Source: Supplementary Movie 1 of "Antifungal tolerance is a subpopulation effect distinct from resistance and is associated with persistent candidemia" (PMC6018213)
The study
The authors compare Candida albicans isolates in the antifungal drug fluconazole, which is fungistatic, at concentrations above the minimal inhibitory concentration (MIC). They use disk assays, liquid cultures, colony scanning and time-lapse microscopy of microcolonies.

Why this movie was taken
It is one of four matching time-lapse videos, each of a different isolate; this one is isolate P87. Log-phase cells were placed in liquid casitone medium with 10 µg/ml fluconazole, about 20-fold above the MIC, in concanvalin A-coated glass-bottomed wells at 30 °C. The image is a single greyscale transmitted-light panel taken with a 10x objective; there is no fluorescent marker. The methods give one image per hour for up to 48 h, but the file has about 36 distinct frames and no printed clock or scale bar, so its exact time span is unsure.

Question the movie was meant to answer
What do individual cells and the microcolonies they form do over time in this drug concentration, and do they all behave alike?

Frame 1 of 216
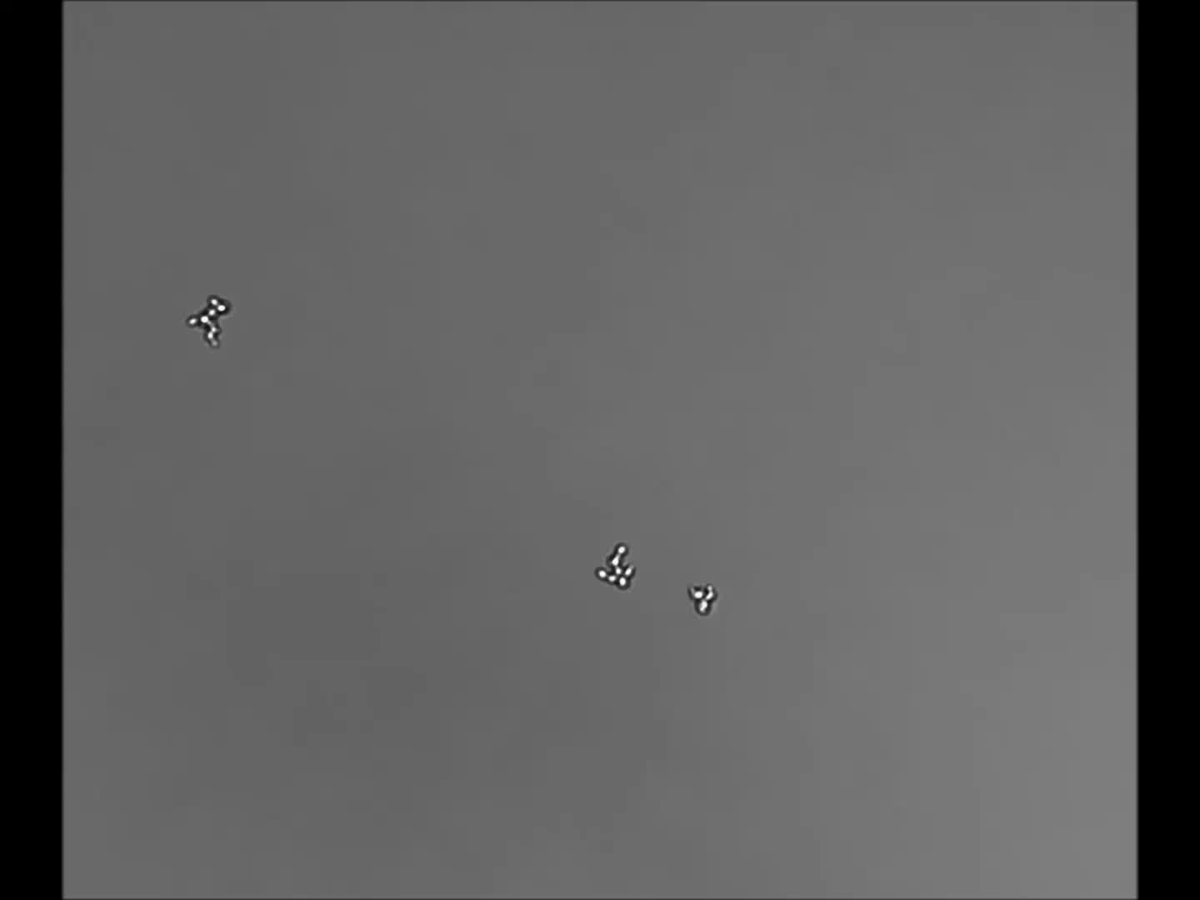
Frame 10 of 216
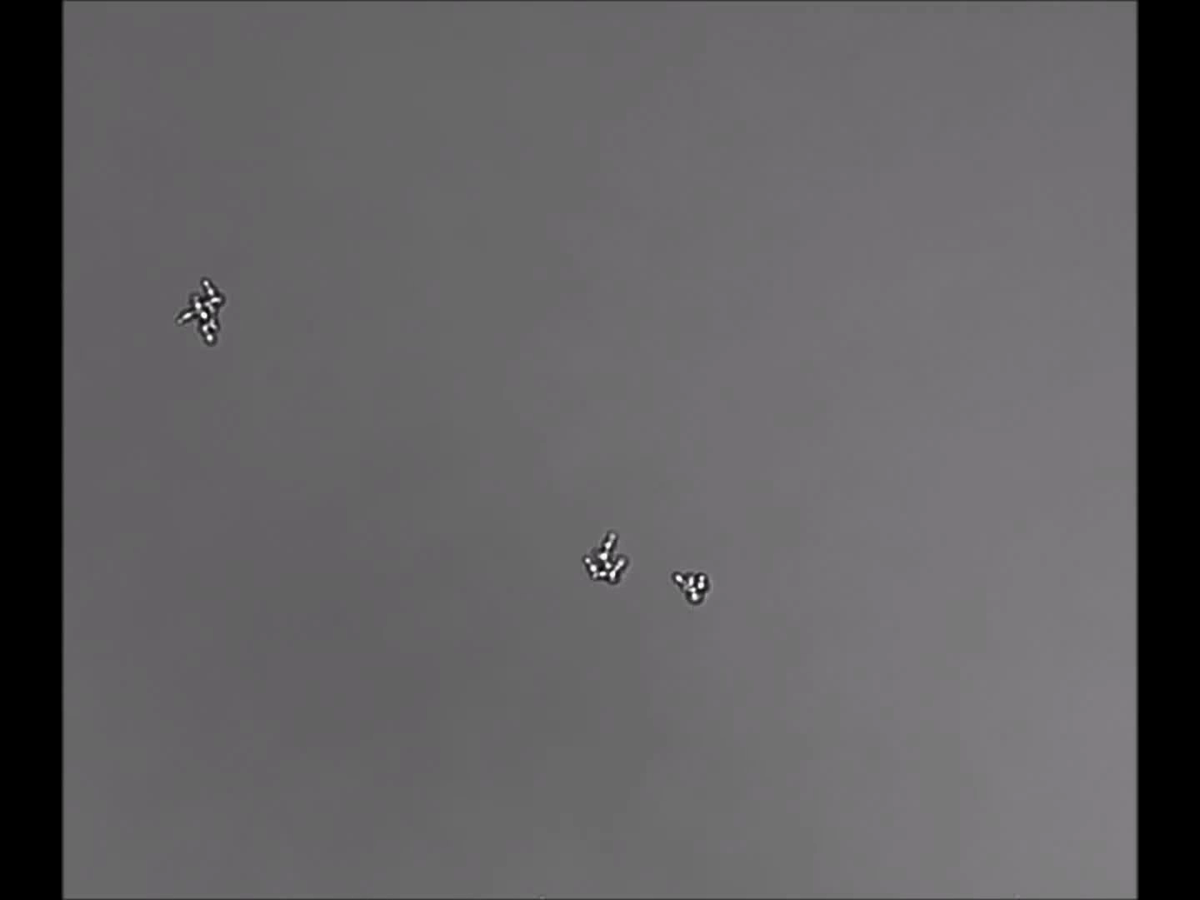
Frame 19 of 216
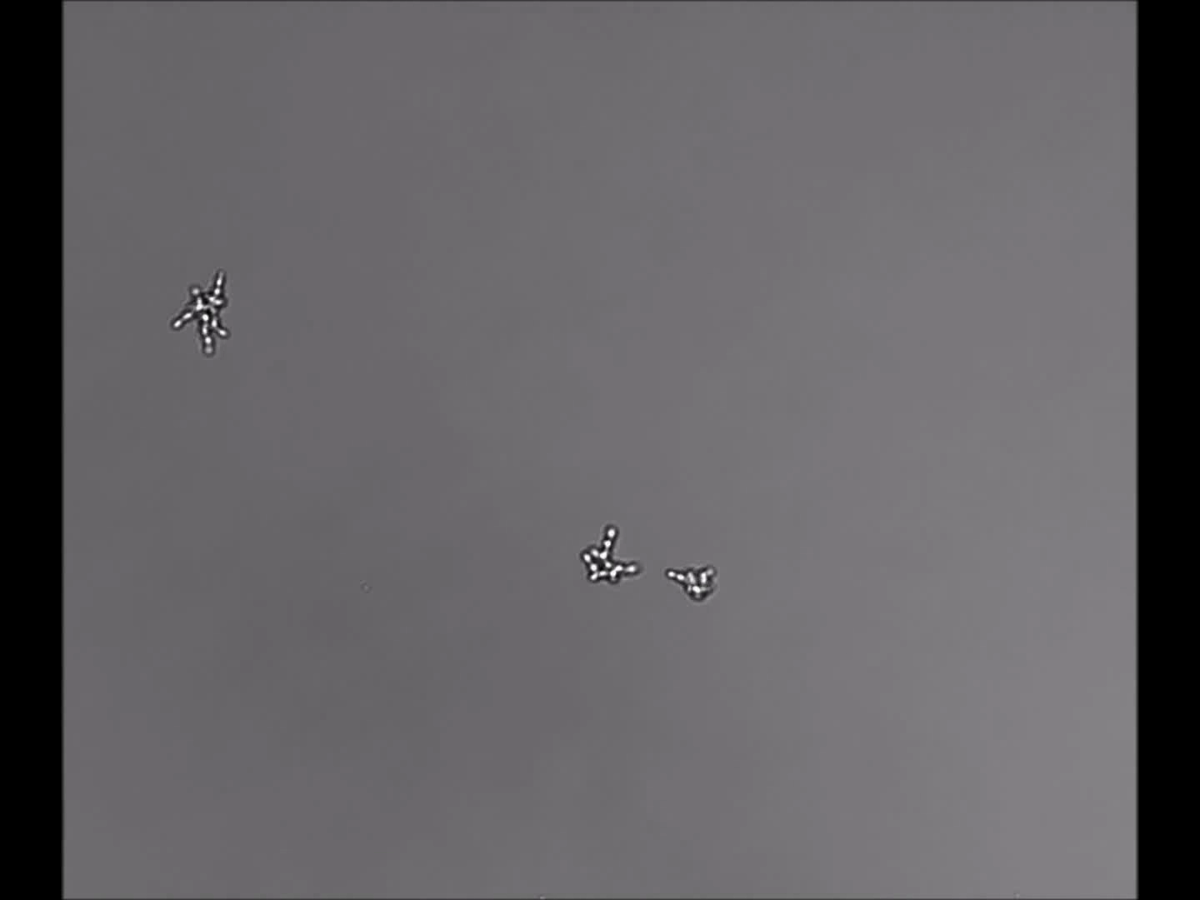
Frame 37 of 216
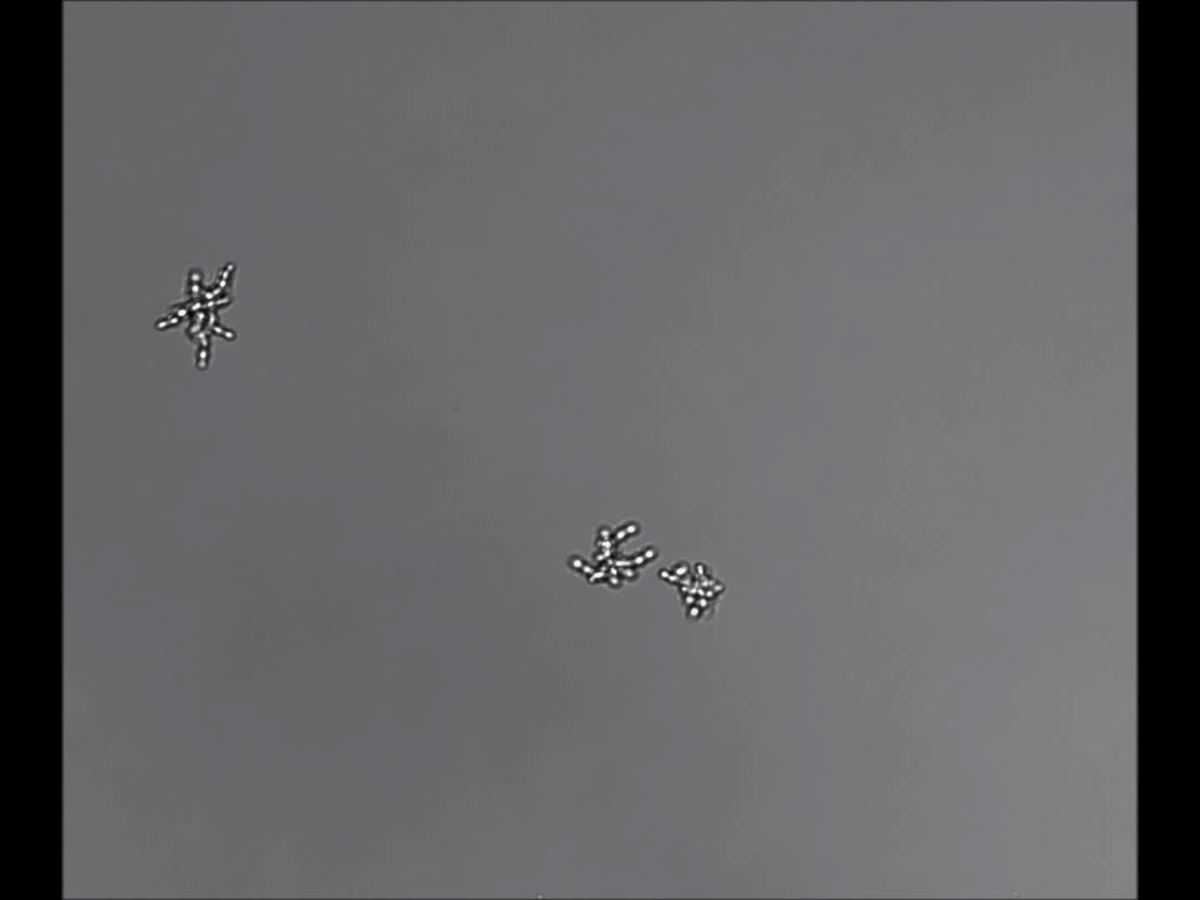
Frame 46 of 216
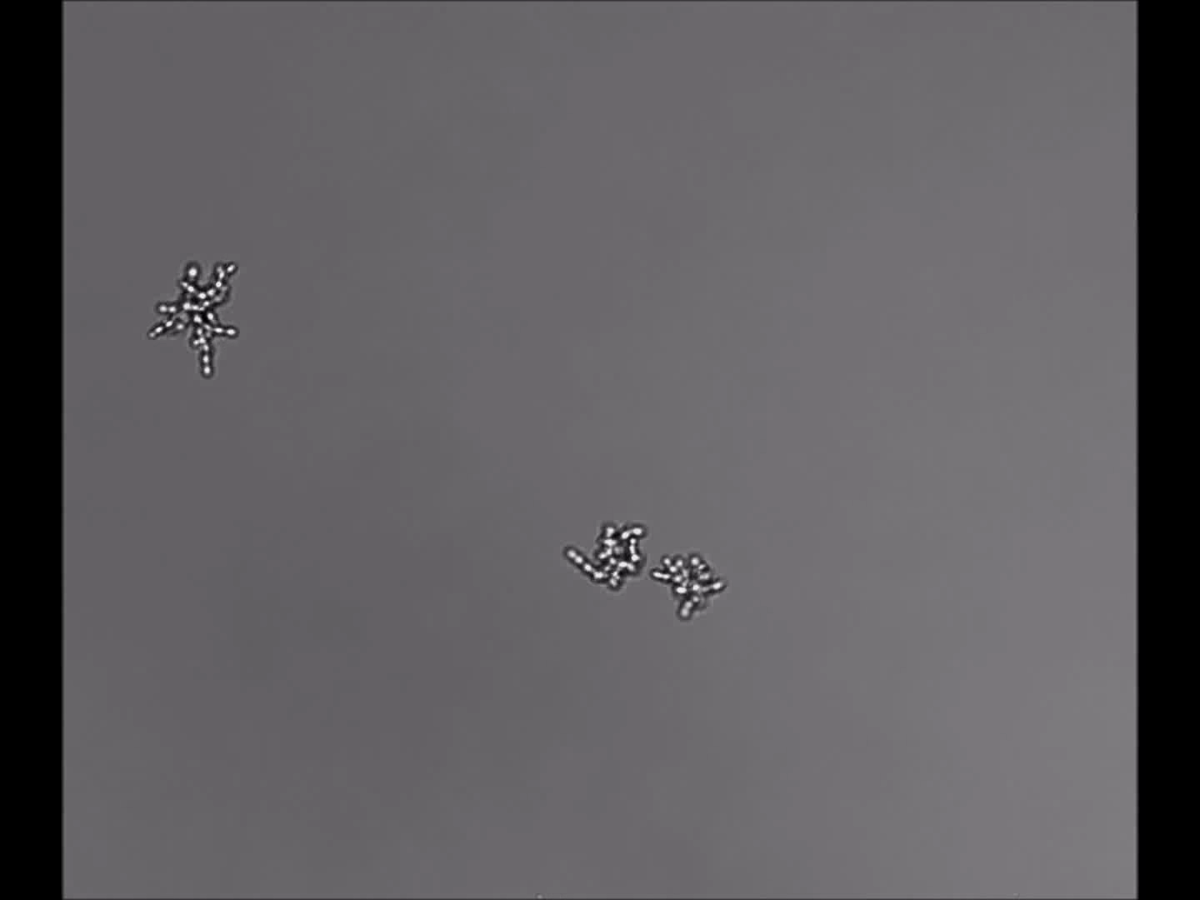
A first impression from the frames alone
Two-phase response: brisk budding for about two doublings, then a near-plateau in every lineage, with no escaping branch. The frames show all three lineages budding quickly up to about frame 64, then adding little from about frames 82-127 to the end. Fluconazole does not stop cells at once, and no branch visibly outgrows its neighbours later. Established knowledge: Erg11 inhibition stops new ergosterol synthesis but leaves existing sterol, so delayed slowing is expected. Inference: this isolate has little sustained supra-MIC growth, and its early growth is carry-over rather than tolerance. Any assay read in the first few hours would misclassify it as tolerant.

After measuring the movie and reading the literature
Low-tolerance Candida divides, then slows under fluconazole
In strong fluconazole the four visible microcolonies of this yeast isolate end almost static, and the three seen from the start first bud briskly for about five hours, whereas three other isolates keep growing; the source paper already reports and plots this.

The cause cannot be tested in this movie: there is no drug-free P87 film, no z-stack and no sterol measurement. What can be tested is the growth pattern, and it is real.

The film holds 24 different images, each repeated nine times, and shows the P87 field of the paper's Fig. 2b, 0-24 h. At one image per hour, 3 of 3 original colonies of Candida albicans P87 expand at 0.24-0.29/h for five hours in fluconazole. By 14-23 h, 4 of 4 colonies, including one that arrives already grown, are at or below 0.013/h. The first reader's outline holds, with limits. Growth before the plateau is nearer three doublings than two. Slowing is gradual. Its onset differs: one colony of the pair is nearly flat by about 9 h while its neighbour goes on adding area. A little late growth remains: darkness rises 20-24% after image 14 and the pair gains some bright spots. No branch visibly escapes, but that rests on inspection, since the sector test was partly spoiled.

The other three isolates also start fast and slow down, but 0 of 10 tracked colonies is near-static at 14-23 h (all at least 0.051/h; the lowest hand-drawn box, in SC5314, 0.029/h). Against a clean separation, one of 16 tracks at 10-15 h, a large SC5314 cluster, reads 0.005/h, and the slowest P78 colony (0.047/h) is close to P87 (0.03-0.04/h). The measure itself works: AM2 colonies give 1.8- to 2.3-fold late growth where P87 gives 1.03- to 1.10-fold, at four thresholds.

The interpretation is partly supported. Early rates overlap between isolates, so a reading in the first few hours could not tell them apart. 'Carry-over' is plausible but untested. A reporter study found polarised ergosterol lost after 2-3 h in this drug concentration with normal budding rates, so growth does not simply end when that pool goes; abnormal sterols may matter too. Death is unlikely, with about 95% of P87 cells viable after 16 h.

All of this is in the source paper. It states that most cells divided for about 5 h and then slowed or stopped to different degrees, marks these colonies as stopped in Fig. 2b, and plots rates from 1500-5000 colonies per strain (Fig. 2c,d). Supplementary Fig. 4 shows no P87 colony peak on drug. Fig. 2d also shows rare faster P87 colonies, so 'every lineage' applies only to this field. What is left unplotted, growth after 15 h, rests on one crowded field per isolate and is weak.

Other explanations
1. Division hidden in depth: about 10% as the main cause. Missing z-stack. Integrated darkness rises about 20-24% in P87 after image 14, against 269 to 1117 in an AM2 colony, where the measure does detect stacking. Some hidden growth is allowed by this.
2. Nutrient limitation or general decline: under 5%. No drug-free P87 movie. Against it: denser fields of the other isolates keep growing, and on drug-free plates P87 colonies appear at a time like the other isolates (Supplementary Fig. 4).
3. Death: unlikely. P87 is 94.96% viable by propidium iodide after 16 h in drug (Supplementary Table 1), among the lower values in the table but high.
4. Cell loss by detachment balancing division: about 5%. Only 1-2 small objects appear, briefly, at images 12-16 and 22-23, not identified; colonies touch and separate.
5. Focus or threshold artefact: under 5% (four thresholds).

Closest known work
PMC6018213 (source; opened): same isolate, field and two-phase behaviour, with far larger numbers. Left over: only individual-colony values and 15-23 h rates.
PMC10746211 (opened at passages; nearest independent paper): C. albicans in 10 µg/ml fluconazole keeps normal budding doubling times over 2-3 h although polarised ergosterol is lost. Same delayed effect; shorter window, direct ergosterol reporter.
PMC9040724 (opened at passages): azole depletes ergosterol, diol accumulates, growth ultimately arrests; erg3 loss restores growth. Biochemistry, not time-lapse.
PMC3958355 (search abstract only, not opened): fluconazole disturbs budding and nuclear cycles; does not address this plateau.

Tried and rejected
First segmentation (local SD) took in letterbox bars and filled whole frames in the P78 and SC5314 movies; replaced by background-subtracted thresholding. Whole-field P87 totals included the bars and were not used. Dark-pixel fraction did not follow growth and was dropped for integrated darkness. Sector analysis was contaminated at the left edge. Automatic tracking drops merging and edge-touching colonies, so the counts in the other movies are a subset. Two further searches found no closer time-lapse study.

